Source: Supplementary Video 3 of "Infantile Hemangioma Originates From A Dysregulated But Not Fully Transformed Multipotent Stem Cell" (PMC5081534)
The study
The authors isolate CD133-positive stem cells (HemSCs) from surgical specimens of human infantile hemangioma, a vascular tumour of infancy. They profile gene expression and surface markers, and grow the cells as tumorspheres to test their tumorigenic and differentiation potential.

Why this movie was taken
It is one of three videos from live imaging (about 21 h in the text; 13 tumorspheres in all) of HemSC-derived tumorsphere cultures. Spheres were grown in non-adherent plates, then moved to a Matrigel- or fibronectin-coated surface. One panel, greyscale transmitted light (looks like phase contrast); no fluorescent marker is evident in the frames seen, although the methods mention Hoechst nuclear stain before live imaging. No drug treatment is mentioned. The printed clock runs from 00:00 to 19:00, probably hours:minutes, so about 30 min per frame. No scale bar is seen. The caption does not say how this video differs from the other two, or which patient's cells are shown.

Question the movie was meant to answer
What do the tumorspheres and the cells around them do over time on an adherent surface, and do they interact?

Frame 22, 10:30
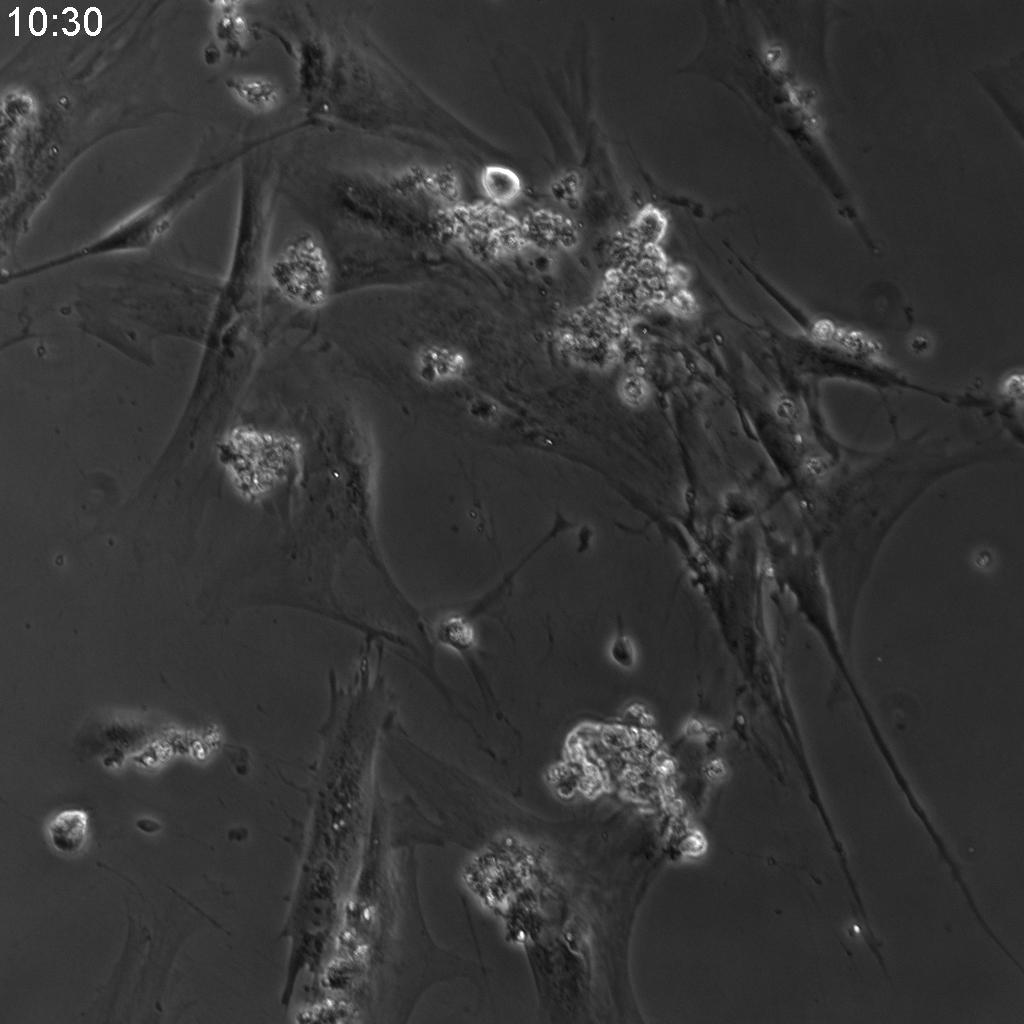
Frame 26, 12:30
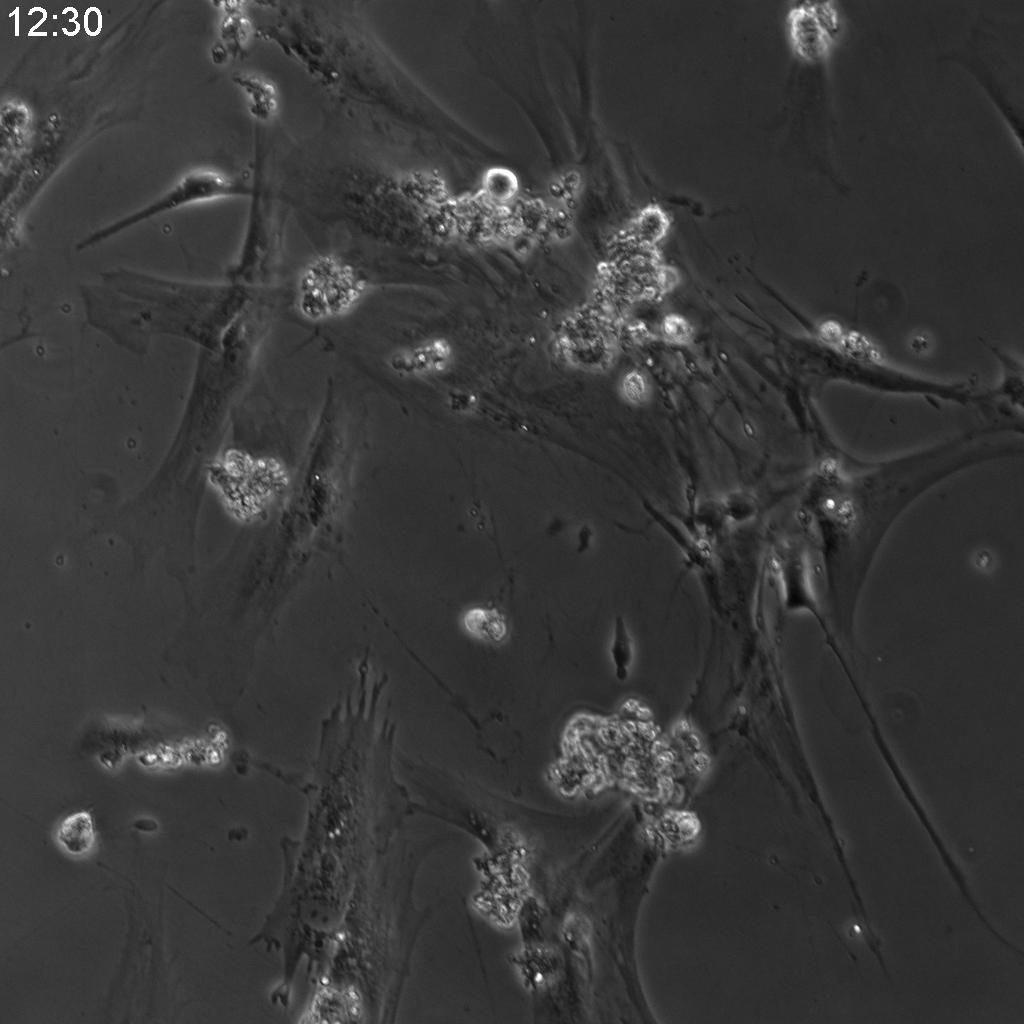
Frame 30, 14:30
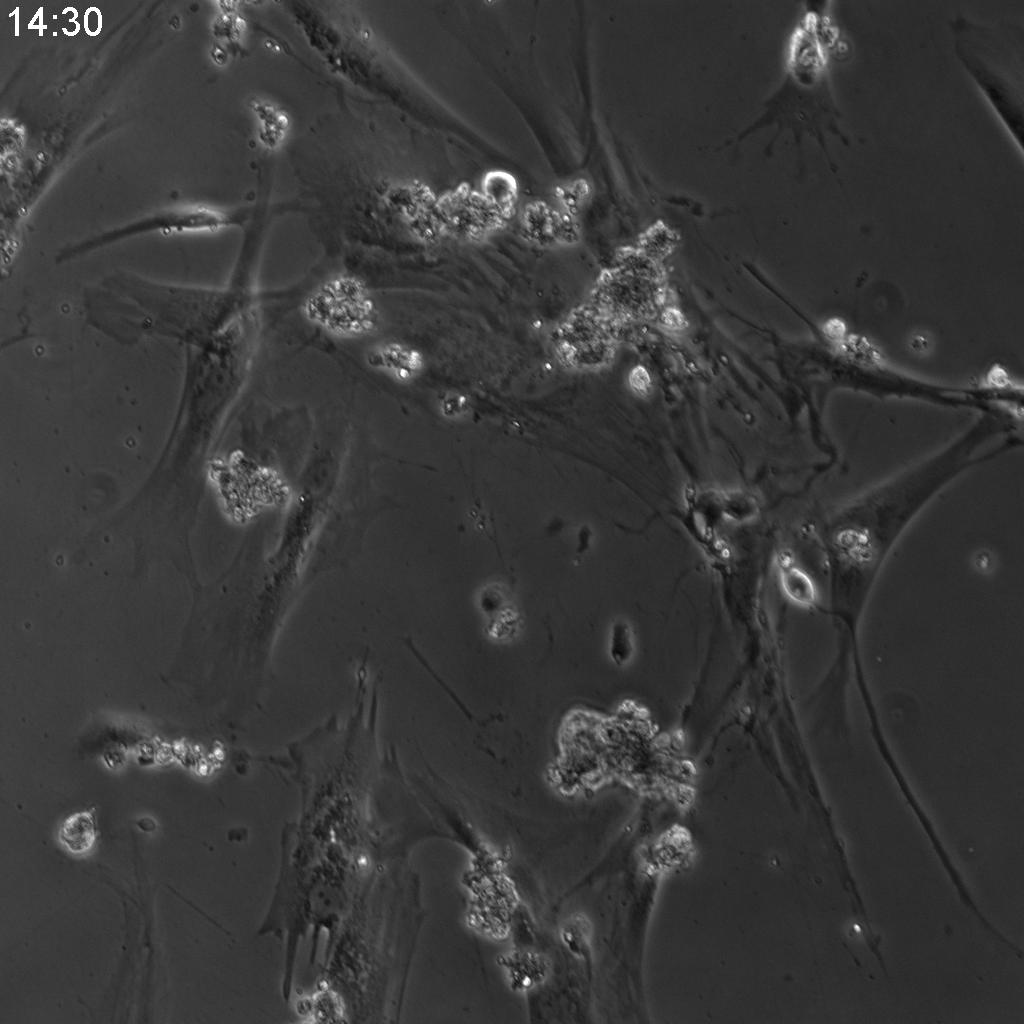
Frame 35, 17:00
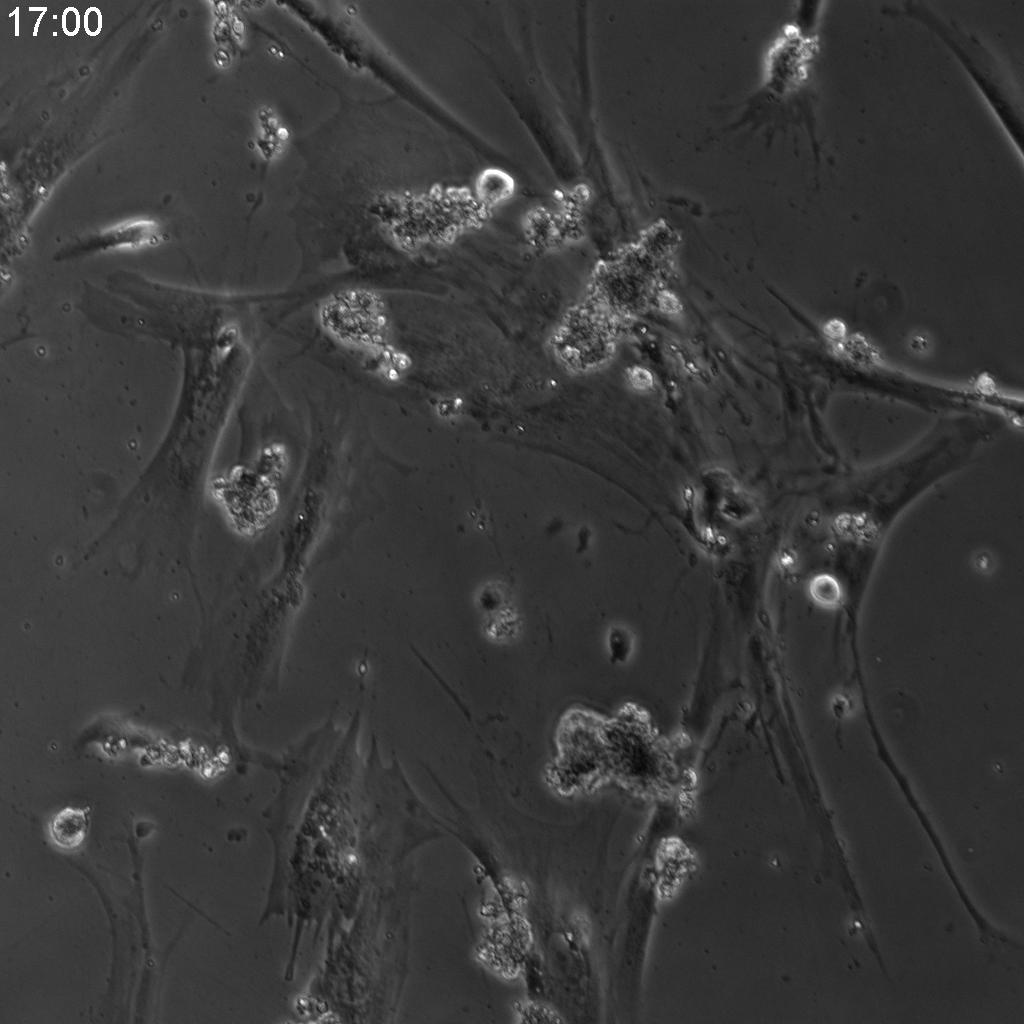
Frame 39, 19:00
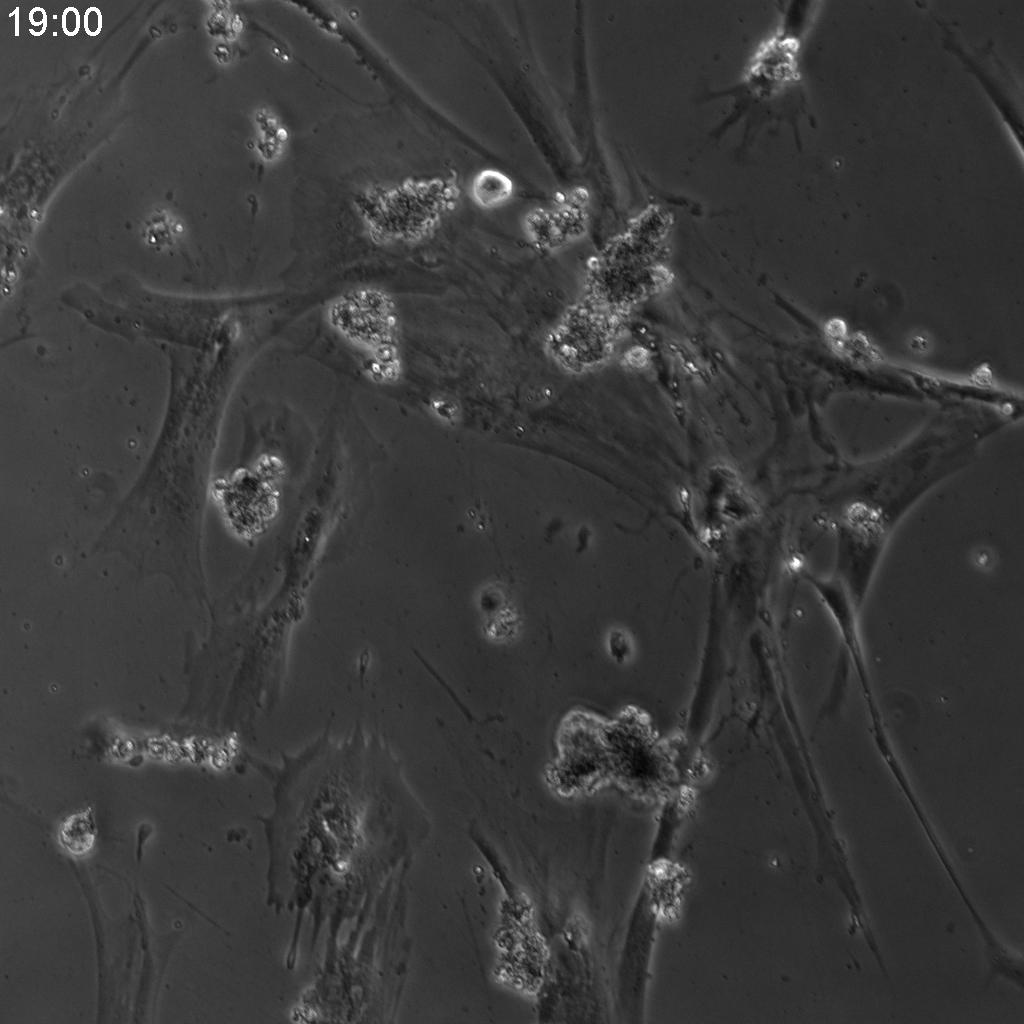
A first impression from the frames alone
Cells that round briefly die, while cells that stay round for hours persist, so death may cause detachment rather than follow it. Seen: the central cell loses its processes around 12:00, is a refractile sphere at 12:30 and a dark disc by 13:00. The upper-left spindle loses its inner process by 16:30, is a sphere at 17:30 and granular fragments by 18:00. By contrast, the cell beside the upper aggregates stays bright and round from about 08:00 to 19:00, and the junction cell stays rounded from 13:00 to 17:30 without visible lysis. Established: anoikis usually takes many hours after loss of anchorage. Inference: about an hour or less from rounding to collapse is short for anoikis, so these two cells may have been committed to die first, with retraction as an early sign. This reverses the causal order suggested in my earlier notes. The two endings also differ (a dark disc versus fragmentation), which may mean two death modes in one field.

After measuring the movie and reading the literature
Rounding time does not predict cell death
Two cells in a hemangioma culture become spheres and collapse within about an hour, but both had been pulling in for longer, and one comparison cell that looked rounded for 4.5 hours spread out again, so this movie cannot show whether dying caused the detachment.

The reader proposed that cells which round briefly die, cells that stay round survive, and so death causes detachment. The test of that order, death and adhesion markers at minute intervals, cannot be run on these files.

Both collapses are real (2 of 2). The central cell beads its processes at 11:30, is a smooth bright lobe at 12:30 and a dark body in a pale halo at 13:00; very bright pixels fall from 777 to 142 in one frame. The granular ball beside it was picked up at about 06:00 and is not part of its death. The spindle is a lobed sphere at 17:30 and granular debris at 18:00. The endings differ in shape, but shape alone cannot name a death pathway.

The timing argument does not hold. The spindle became refractile from 09:00-10:00 and drew in its outer end by 11:30, so visible retraction began about seven hours before collapse. The central cell took 1.5-2 h. A Video 2 cell was retracted for over six hours before a blistered collapse. Only the fully round stage is under an hour, which is one or two frames here.

The comparison cells do not help. The junction cell was elongated until 16:00, kept a process, and re-spread by 18:00, which the reader missed. The upper cell keeps a thread and is only seen to stay bright. Neither is shown to be detached. A top-right cell retracts abruptly at 11:30-12:00 and survives, against the claim that rapid rounding means death.

I tested whether a retained tether separates the fates. Three of three persisting cells have one and the two named deaths lose theirs, but the Video 2 cell dies with a thin process still visible, so this is not a rule.

My best account is ordinary death ending a progressive retraction (3 of 3 collapses found), mixed with reversible retraction of living cells. Published label-free imaging describes apoptosis as gradual rounding and loss of contact then blebbing, and rounding after partial de-adhesion is viable and reversible. Death before final release is only slightly favoured (50-55%): the spindle is already lobed when first round, but the central cell is smooth. Adhesion-loss-first death, including non-apoptotic forms, and light or Hoechst stress stay open.

The source paper's searched text, Figs 6-7 and supplement text do not treat death or rounding in these movies. What is left as new is small: one cell's 4.5 h refractile episode that ended in re-spreading.

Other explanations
1) Adhesion-loss-first death, including anoikis (about 25-30%). For: 2 of 2 named cells lose visible attachments before collapse; hours of partial retraction (spindle) could supply the delay; anchorage loss can also cause non-apoptotic death (PMC4669778). Against: final release to collapse is 1-2 h, short for anoikis (established knowledge); the Video 2 cell collapses with a process still visible.
2) Mechanical retraction or load from a carried clump (about 10%). For: the central cell carries a large clump and a neighbour retracts beside it. Against: the spindle carries only small particles; the clump-bearing top-right cell survives.
3) Light plus Hoechst stress (5-10%, can combine with the others). For: Hoechst staining before imaging is in Methods. Against: no unlit control, so untested; a Video 2 cell was already retracted at 00:00.
4) Mitotic rounding or arrest of the junction cell. Against: elongated for 3 h, keeps a process, no daughters. Slippage not excluded.
5) Focus, drift or brightness artefact (<3%): neighbours stay sharp; the changes are local and persist.

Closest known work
Nearest: PMC6994697 (opened). Label-free timing of apoptotic and lytic death in prostate lines. Same: gradual rounding and loss of contact then blebbing; blebs and swelling to rupture in lytic death. Differs: drug-treated lines, caspase-3/7 and PI readouts, hundreds of deaths.
PMC10165398 (opened): partial de-adhesion drives interphase rounding in about 15 min; cells stay viable and can re-spread. Differs: HeLa, enzymatic release, no spontaneous hours-long episode.
PMC4669778 (opened): non-apoptotic death after anchorage loss, LDH release up at 72 h; mammary epithelium.
PMC4914288 (opened): most drug-detached breast cancer cells were viable and about 40% re-adhered.
PMC11354573 (abstract only): caspase-3 knockdown reduces autoantibody-induced keratinocyte detachment.
Left as new: only the setting (hemangioma cultures) and one spontaneous 4.5 h reversible episode; no paper on this was found in hemangioma.

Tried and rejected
A tether rule (tethered cells survive, released cells die) was tested at high contrast and rejected as a rule: the Video 2 cell dies with a process visible at 06:00-07:00. Automatic tracking of the central and upper cells drifted or merged with clumps; the central cell was re-measured in a fixed box and upper-cell values after 09:00 were dropped. Early dimming of the Video 2 cell was not used because illumination ramps then. Loss of brightness as a death marker was rejected because re-spreading gives the same fall. Fusion of the upper cell's two bodies was not pursued: one dumbbell-shaped cell rounding up fits as well.

